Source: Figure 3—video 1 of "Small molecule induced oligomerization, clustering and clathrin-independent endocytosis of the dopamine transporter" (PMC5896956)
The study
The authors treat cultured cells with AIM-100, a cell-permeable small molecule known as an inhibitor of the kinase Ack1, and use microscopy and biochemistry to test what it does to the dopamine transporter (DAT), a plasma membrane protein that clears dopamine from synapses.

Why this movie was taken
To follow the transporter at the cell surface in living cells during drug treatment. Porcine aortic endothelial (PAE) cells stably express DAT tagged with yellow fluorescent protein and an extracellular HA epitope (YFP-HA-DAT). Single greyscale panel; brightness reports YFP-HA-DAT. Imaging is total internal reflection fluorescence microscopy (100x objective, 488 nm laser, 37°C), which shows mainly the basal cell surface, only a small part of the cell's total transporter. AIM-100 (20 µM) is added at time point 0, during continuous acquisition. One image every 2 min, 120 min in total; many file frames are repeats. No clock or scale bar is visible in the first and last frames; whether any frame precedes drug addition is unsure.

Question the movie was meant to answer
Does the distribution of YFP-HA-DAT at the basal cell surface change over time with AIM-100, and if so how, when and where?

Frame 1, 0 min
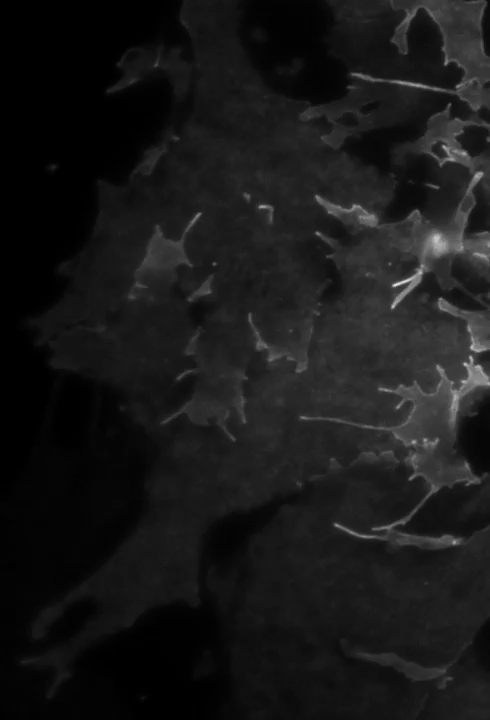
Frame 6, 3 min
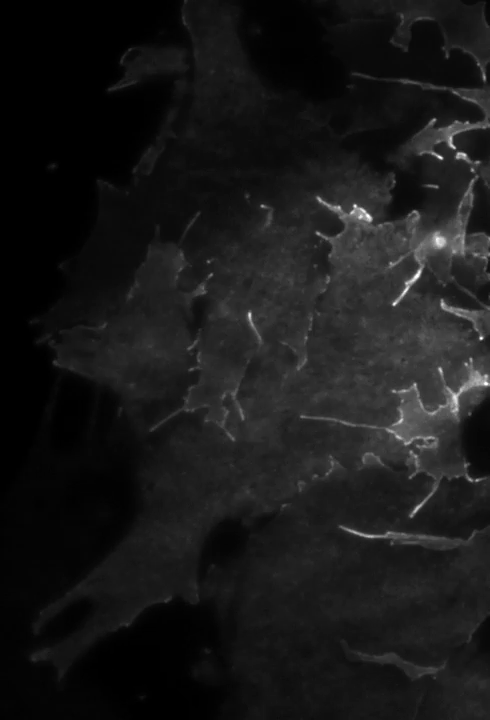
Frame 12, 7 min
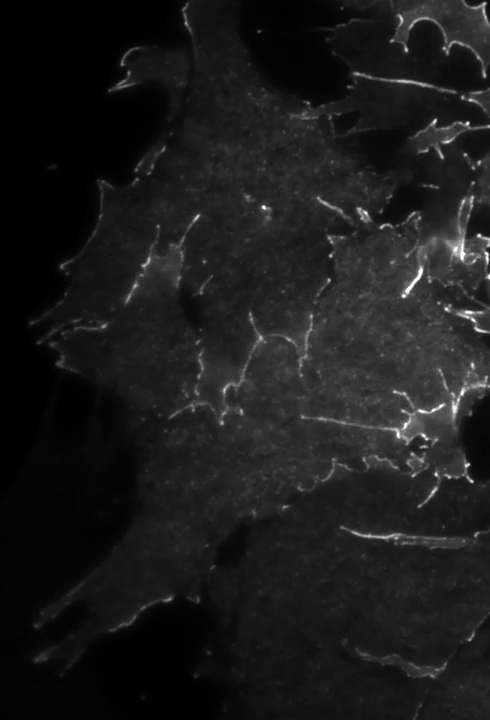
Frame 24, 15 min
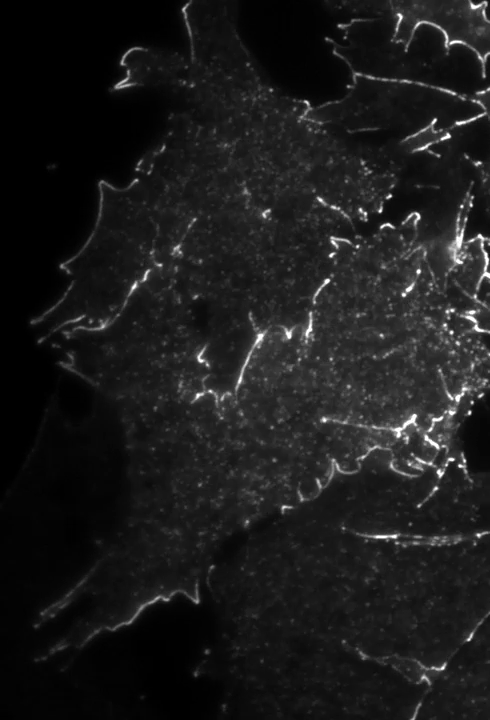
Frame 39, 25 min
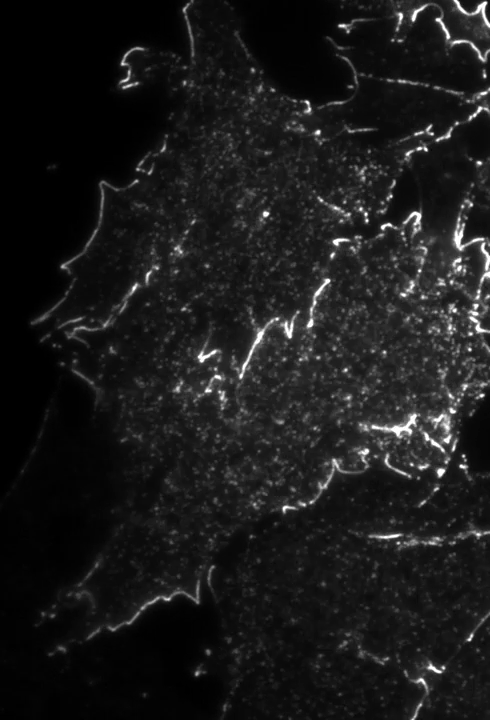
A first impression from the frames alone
Lamellar sheets collapse into thin branched outlines in the first 10-15 min, after which many cell edges barely move for over 90 min. Seen: at 0 min the patches are filled, bright sheets. By 10-15 min they are branched lines with dim interiors. From about 25 min the left margin, the border between the central cells and many isolated segments keep nearly the same position and kinks to 120 min, with only local turnover. The notes treat this mainly as DAT leaving sheet interiors. An alternative inference is that the treatment first makes sheets retract and then suppresses protrusion, so DAT reports a change in cell mechanics or actin as well as its own clustering. It is also possible that condensed DAT or its curvature preference stabilises narrow ridges. If retraction comes first, curved membrane would be created before transporter gathers there.

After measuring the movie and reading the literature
Cell sheets shrink, then many edges settle
In one movie, five of five thin cell sheets carrying the fluorescent dopamine transporter shrank to bright narrow outlines within about 25 minutes of drug addition, and just under half of the outlines present then (24 of 56) were still in place some 90 minutes later.

What this movie cannot settle comes first: there is no vehicle or pre-drug movie and no membrane or actin marker, and the one test I could add to separate moving membrane from departing transporter was inconclusive.

What is seen is clear. At the start, thin filled sheets spread over neighbouring cells. Five of five that I examined shrank to bright outlines by about 25 min. In three, fitted edges travelled inward, by about 45 px (roughly 3 um) at the left lamella and 25 px at each of the two right-hand sheets. In the other two, area fell by about 49% and 41% in 14 min. In four of five, the remaining sheet broadly kept its brightness as it shrank, and the edges bowed between pinned points. These favour membrane withdrawal, about 0.7. Against it, fixed points inside two sheets mostly showed no drop, cell-body control points sometimes dropped as steeply, and the ground uncovered by the left lamella brightened rather than staying flat. A transporter-rich domain shrinking within a stationary sheet remains possible.

The claim that retraction precedes gathering is not general. Two outer margins brightened with little movement, and the left lamella's rim brightened sixfold before most of its travel; the right upper sheet moved early. The two processes overlap.

Later quiet is real but partial. Over 24-48 min 41 of 56 ridge segments stayed within 3 px; over 72-96 min 59 of 66, against 10 of 34 in the first 24 min and 0-5 by chance. From 24 to 116 min 24 of 56 stayed and 15 were lost. One edge advanced about 25 px.

Cause is untested. Single stills with cocaine, with NET or SERT, and with another Ack1 inhibitor point away from a generic drug effect. AIM-100-treated HeLa cells with DAT keep many protrusions, which points the other way.

The source paper reports accumulation at cell edges and prints this field at 0 and 45 min, but I found no mention of sheet retraction or edge slowing. The nearest later paper reports less DAT at protrusions and ruffles and argues that clustered DAT bends membrane inward. What is left as new is narrow: in one field, sheets shrink by moving edges and ridges become more persistent. That DAT clustering causes it I rate at 0.2. The practical caution is that some of the edge accumulation in this movie may be sheet membrane gathered into rims.

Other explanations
1. Transporter leaves, or a transporter-rich domain shrinks within, a stationary sheet: about 0.25. For: cell bodies lose diffuse signal in place (centre body 53-66 to 30 by 30 min); the step-or-fade test does not exclude it. Against: translating edges and kept interior brightness.
2. Ordinary ruffling or lamella turnover, 0.25 for the early part. For: edges already move between 0 and 2 min and there is no baseline. Against: 5 of 5 shrink and I saw none reform.
3. Off-target drug effect on actin, about 0.3. For: AIM-100 is a kinase inhibitor; HeLa/DAT cells that retain protrusions argue that DAT plus drug is not sufficient. Against: NET/SERT, cocaine and KRCA-0008 stills.
4. Phototoxicity, medium addition or settling, about 0.2. For: gradual slowing, no vehicle movie. Against: the cocaine field to 30 min, silent on later times.
5. Drift, scaling or saturation: excluded as the main cause. Brighter late ridges are easier to detect and may inflate the slowing.
(Rivals overlap, so these do not sum to 1.)

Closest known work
Nearest opened: PMC5896956 (source): edge accumulation and clustering in this same movie. Left as new: that the sheets themselves shrink by moving edges, and that ridges become more persistent.
PMC8010718 (opened, passages): AIM-100-like compounds lower YFP-HA-DAT at filopodium-like protrusions and ruffles; proposes that clustered inward-facing DAT favours inward-curved membrane. Same cells and compound class; no edge kinetics in the passages read; its Videos S1-S2 not viewed.
PMC5511133 (opened, passages): outward-facing DAT concentrates in filopodia and edges and may promote filopodia; no AIM-100 passage found.
Caltagarone 2015: DAT induces filopodia; known only as cited in PMC5511133, not found in the open set, not read.
PMC3522597 (search abstract only): CD82 expression reduces protrusion and retraction; related effect, different protein.
Searches on Ack1/AIM-100 and lamellipodia gave no matching report in the openly licensed set.

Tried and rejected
Step-or-fade test at fixed points: inconclusive, fails its control. Threshold segmentation of the left lamella: followed the cell body. Low-threshold footprint: nearly flat for 20 min, later confounded by dimming, so no whole-cell shrinkage shown. Edge fits for rectangle, tail, tongue and late right lower sheet jump between puncta and are not used. 2-min skeleton displacement is at the detection floor (median 1 px). "Retraction first" as a general order: not upheld. "All edges freeze": rejected (15 of 56 segments lost). Fig 6 fields: too crowded to judge.

